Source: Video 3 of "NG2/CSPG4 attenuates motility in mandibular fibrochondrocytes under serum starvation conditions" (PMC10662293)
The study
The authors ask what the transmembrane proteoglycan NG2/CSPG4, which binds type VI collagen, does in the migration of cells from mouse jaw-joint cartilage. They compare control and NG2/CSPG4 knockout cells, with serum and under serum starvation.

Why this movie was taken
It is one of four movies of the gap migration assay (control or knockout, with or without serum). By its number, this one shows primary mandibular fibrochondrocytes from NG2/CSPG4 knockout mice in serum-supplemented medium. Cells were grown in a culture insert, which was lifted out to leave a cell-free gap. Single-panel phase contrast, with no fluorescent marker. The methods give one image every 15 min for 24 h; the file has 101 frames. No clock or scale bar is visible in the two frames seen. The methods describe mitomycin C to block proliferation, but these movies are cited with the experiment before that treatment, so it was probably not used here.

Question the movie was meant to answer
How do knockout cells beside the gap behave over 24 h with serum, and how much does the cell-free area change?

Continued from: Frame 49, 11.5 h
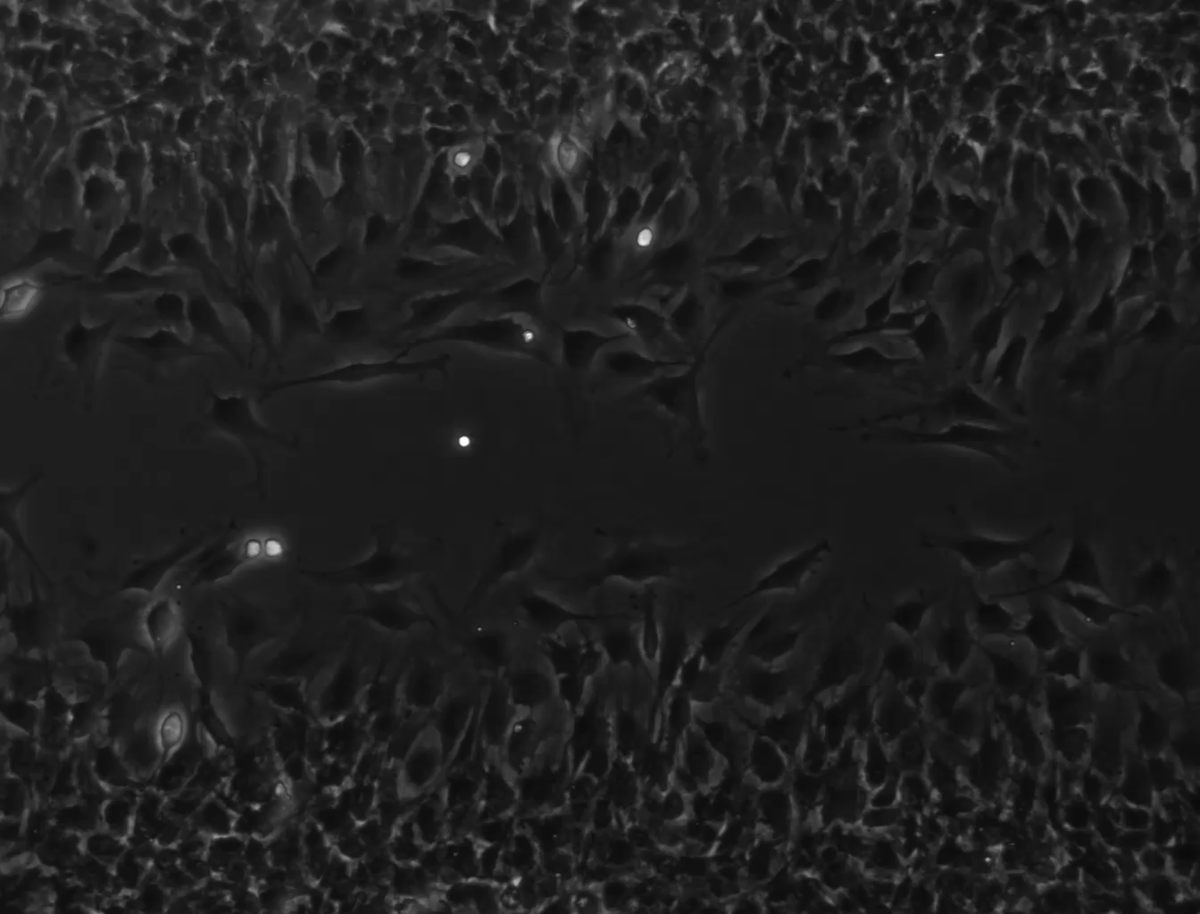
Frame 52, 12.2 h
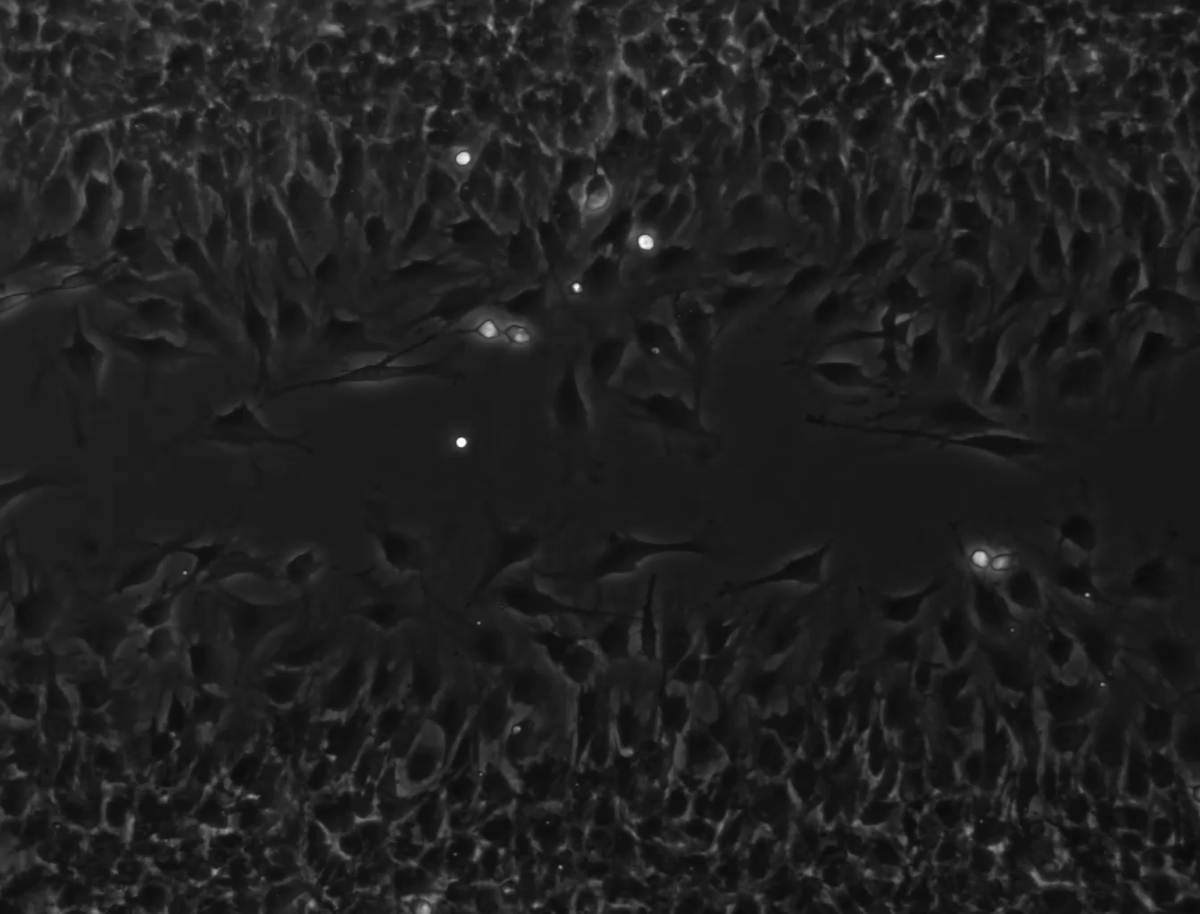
Division is conspicuous in this interval, while the presumed knockout cells keep closing the gap somewhat more slowly, by roughly an eighth to a sixth of its 11.5 h width. The bright pair at the front respreads by 12.0 h. The cells rounded at 11.5 h confirm they were in mitosis: several in both sheets become pairs by 11.8 to 12.0 h and flatten within about 15 to 30 minutes. Two more front cells, one per margin, contract, round up and are pairs by 12.2 h, again split roughly along their former long axis. One keeps a thin process in line with its daughters, consistent with retained adhesions orienting the spindle. Many divisions lie in the front rows, where serum and relieved crowding probably favour proliferation. Two round bodies stay undivided throughout, so may be loose or dying.

Migration continues locally. The stalled leader finally brings its body a little forward as its tail fades, supporting slow rear release, while a neighbour elongates straight into the gap. The two-pronged leader barely moves: its forward process dwindles as the sideways one lengthens, so it is re-steering.

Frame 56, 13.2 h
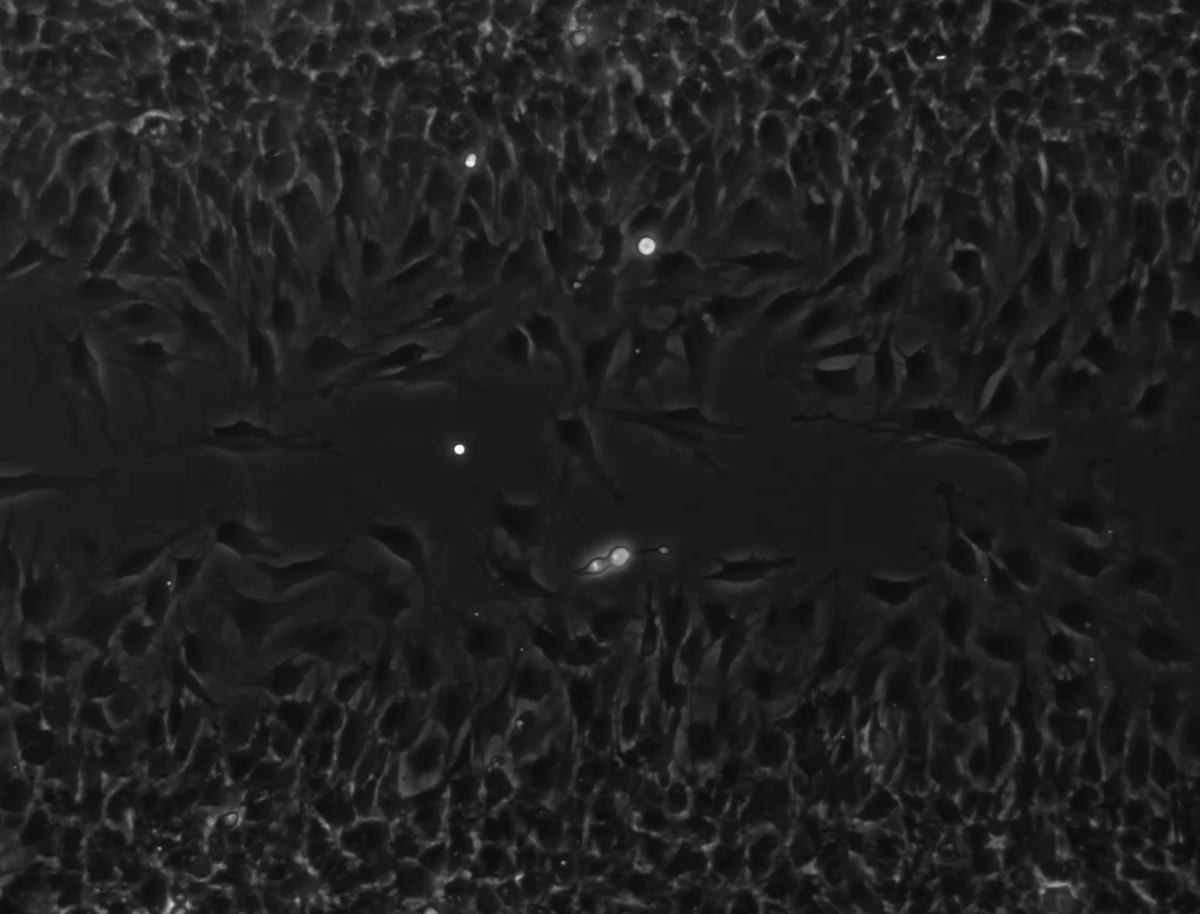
The presumed knockout cells keep gaining ground, unevenly, the gap losing about a quarter of its 12.2 h width, and one centre-gap leader shows the full migration cycle. It lengthens a process toward the opposite sheet until about 12.7 h, then the tip nearly holds. By 13.0 h its rear is drawn out into a tail; by 13.2 h the rear is blunt and the body has moved forward. Myosin tension against front adhesions probably built up until the rear let go, a faster release than in the earlier stalled leader. A cell opposite also steps forward, so here the fronts nearly meet. Other leaders stretch along the gap and gain little, including the two-pronged one, which settles on its sideways axis.

Both 12.2 h pairs flatten by 12.5 h, and a process grows into the gap beside one of these sites, probably from a daughter. Behind that margin, another cell rounds, divides and respreads between 12.7 and 13.2 h. An elongated front cell becomes a pair by 13.2 h, keeping a thin process along its former axis.

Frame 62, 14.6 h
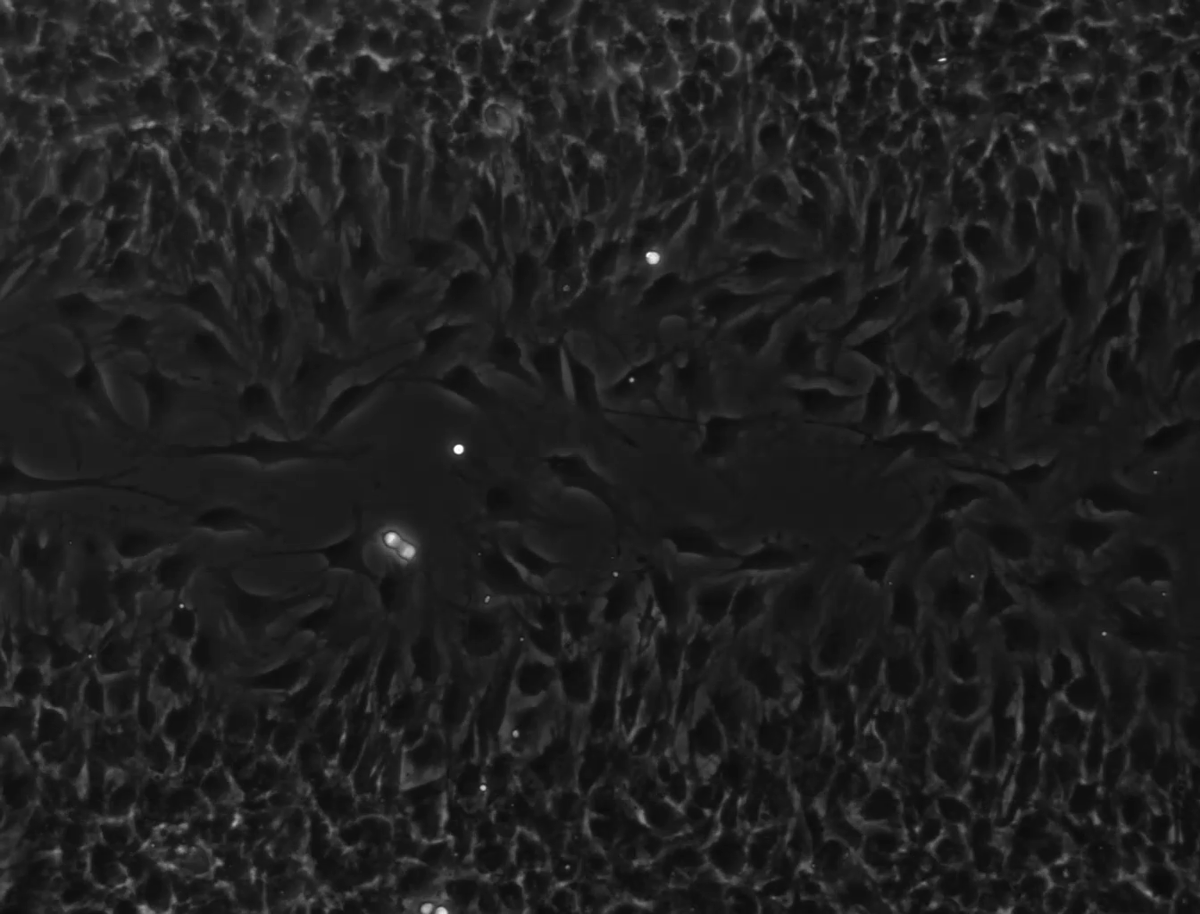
The presumed knockout cells now start to bridge the gap, leaving partly enclosed pockets of bare substrate rather than one open channel. The centre-gap leader extends its process to the opposite margin by about 13.9 h, then brings its body forward, shortens and broadens into a curved front by 14.6 h. A cell from the other sheet advances beside it. Further along, another front cell moves up almost to the opposing leaders, although low contrast leaves true contact unproven. Elsewhere, leaders lying along the gap mostly lengthen their processes without carrying their bodies across it, so closure remains uneven.

Division continues: the front pair respreads by about 13.7 h, and a cell deeper in the same sheet becomes a pair by 13.7 h and flattens by 14.2 h. Another front cell, still spread at 14.2 h, contracts by 14.4 h and is a pair by 14.6 h. In contrast, a round body in the opposite sheet turns two-lobed at 13.4 h but never flattens, then shrinks after 14.2 h. It is probably a dying cell, since true daughters here respread quickly.

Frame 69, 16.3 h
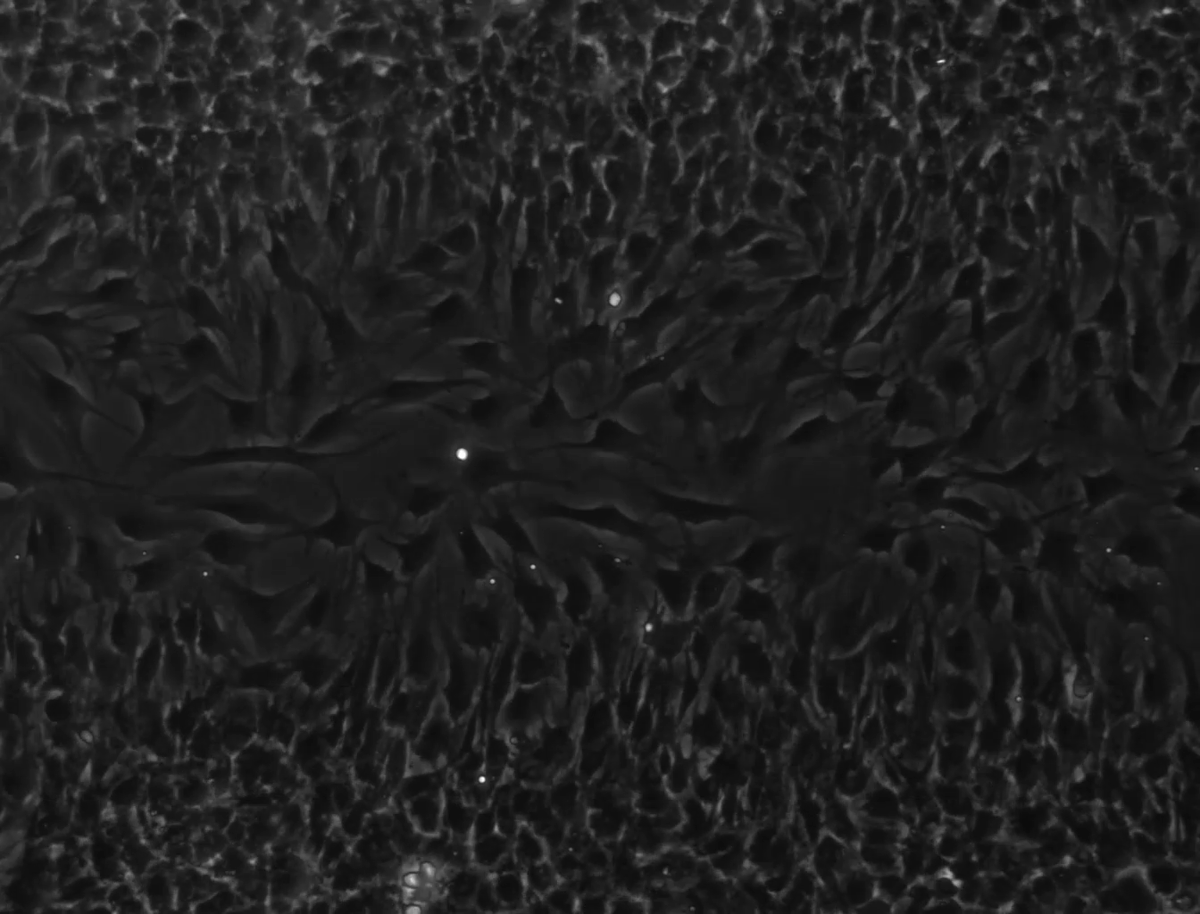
The presumed knockout cells shift from crossing the gap to filling it: the open channel breaks down into small pockets, the largest right of the first bridging site, and the visibly bare area falls by roughly two-thirds. Several leaders that had lain along the gap now widen sideways, spreading broad, curved lamellae over the substrate between the fronts. This probably reflects Rac-driven actin pushing a wide edge against little crowding, so closure no longer requires each body to travel across. One spindle-shaped front cell does step into the gap by about 15.4 h, then broadens and turns along it on meeting opposing cells. This is compatible with contact inhibition redirecting protrusion, though contact remains hard to resolve.

The front pair starts flattening by 15.1 h and its daughters are largely spread by 15.4 h, occupying nearby substrate. A pair deep in the opposite sheet flattens by 15.1 h. The suspected dying cell there loses refractility by 15.8 h, then small bright bodies appear nearby and drift toward the gap, probably its remains.

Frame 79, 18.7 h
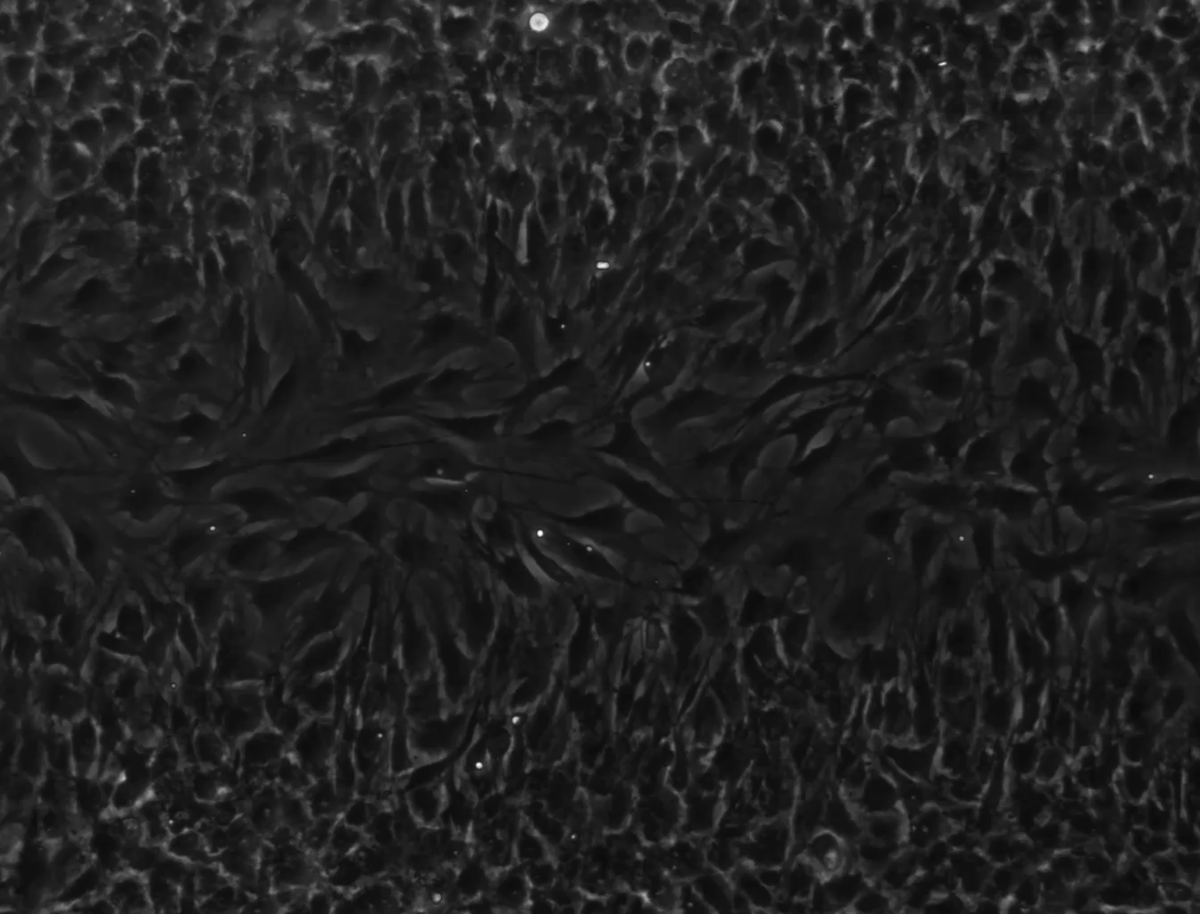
The presumed knockout cells have all but closed the gap, and closure is giving way to packing. The largest bare pocket, right of the first bridging site, shrinks steadily as cells from both sheets widen or step into it, leaving a small, poorly outlined patch by 18.7 h; thin lamellae could already cover part of it. Left of that pocket, cells whose broad lamellae had filled the gap become narrower and line up along it, as followers press in from both sides. Crowding and contact guidance probably limit sideways protrusion, so the cells form interleaved streams along the seam, still more loosely packed than the sheets behind.

Few cells divide visibly now; one at the edge of the lower sheet rounds by 17.3 h and blends into its neighbours by 18.0 h, probably a division. A small bright body near the seam is not one: no spread cell rounds up there, it appears beside the bright bodies that drift in from behind the margin, stays compact from 17.3 to 18.0 h, then is only small dots by 18.2 h, as a dying or loose cell would. The long-lived round body in the gap loses refractility by 18.2 h without visible daughters; it may have died or detached. NG2/CSPG4 is therefore not essential for near-complete closure with serum, if the genotype is as presumed.

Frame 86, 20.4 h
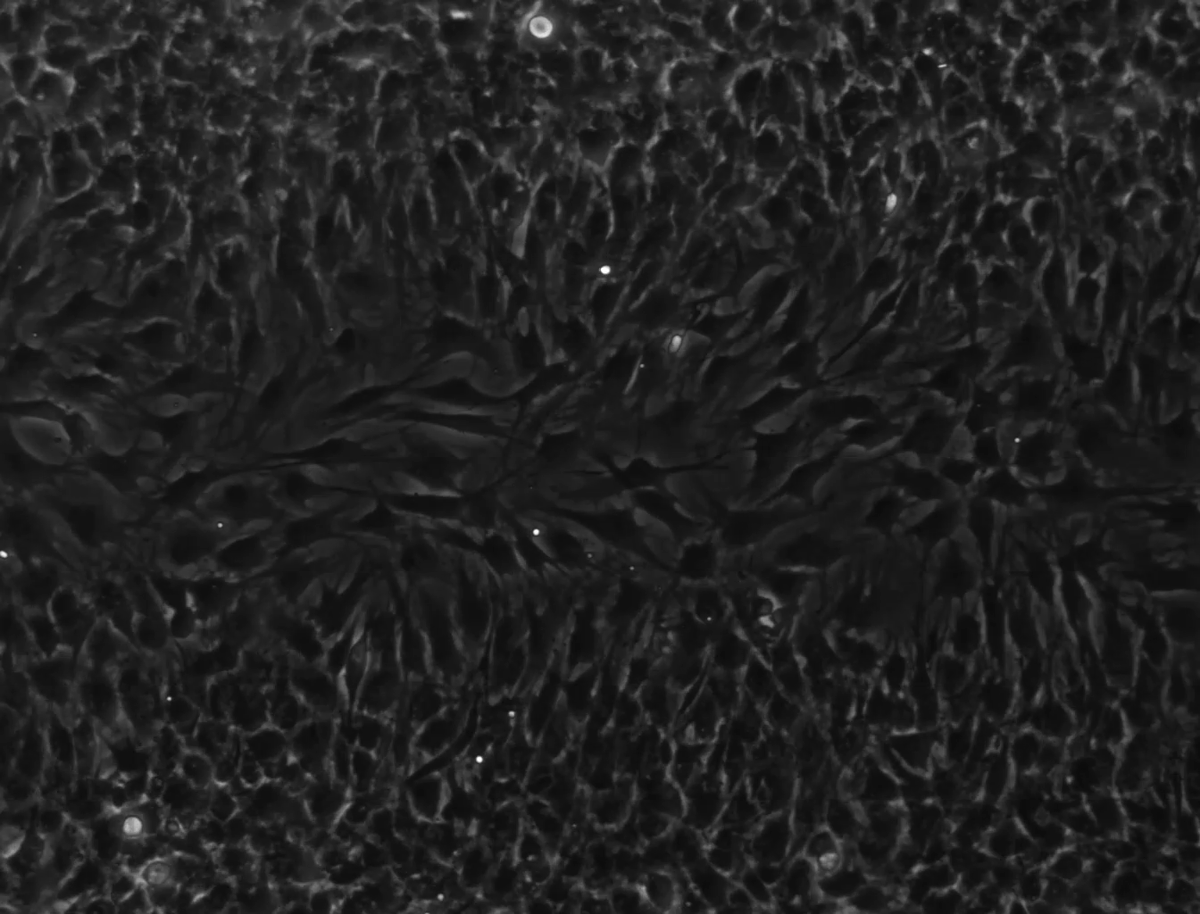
The presumed knockout cells have now closed the gap as far as phase contrast can resolve. Broad, flat cells and a many-pronged cell occupy the last doubtful patch, and I see no clear bare substrate, though a thin slit could be missed. With no free edge left, movement becomes local rearrangement: seam cells stay larger and flatter than those behind, lying mostly along the former gap, while followers, many elongated toward the seam, press in from both sides. Crowding probably now limits protrusion.

Division picks up again, so the low activity in the last interval was only a lull. A broadly spread cell at the seam contracts by 19.9 h, is a pair by 20.2 h and has flattened by 20.4 h. Other cells near the seam and in both sheets round up and respread similarly. Loss of free space has therefore not yet visibly stopped the cell cycle. By contrast, two bodies that turned refractile at about 19.0 to 19.2 h show no respreading daughters; they may be dying.

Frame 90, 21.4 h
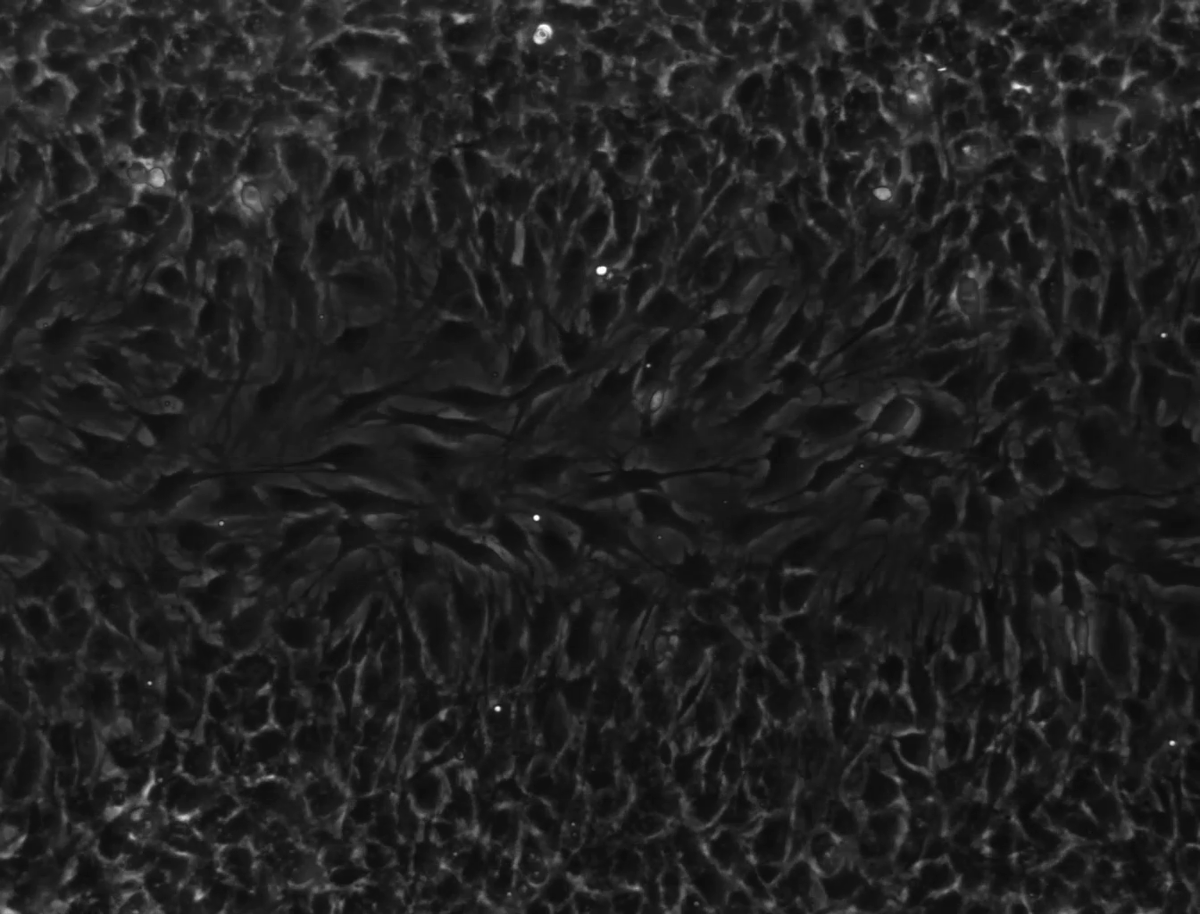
The presumed knockout cells stay closed over the former gap and now mostly rearrange locally and divide, with little net travel. Seam cells remain broad and lie mainly along the gap; the many-pronged one barely shifts, its processes drawn out along the seam. With neighbours on all sides, contact probably cancels any steady pull in one direction.

Division is the clearest change. One cell beside the seam is round by 20.9 h with a thin line across its middle, possibly aligned chromosomes, becomes a pair by 21.1 h and is flat by 21.4 h, when another rounds nearby. In the opposite sheet, an elongated cell becomes bright and spindle-shaped by 20.9 h, seems to split along its long axis and respreads by 21.4 h. Serum probably still outweighs crowding as a growth signal.

One small refractile body above the seam persists without respreading, favouring a dying cell. Another, near the top, turns two-lobed, its fate unclear.

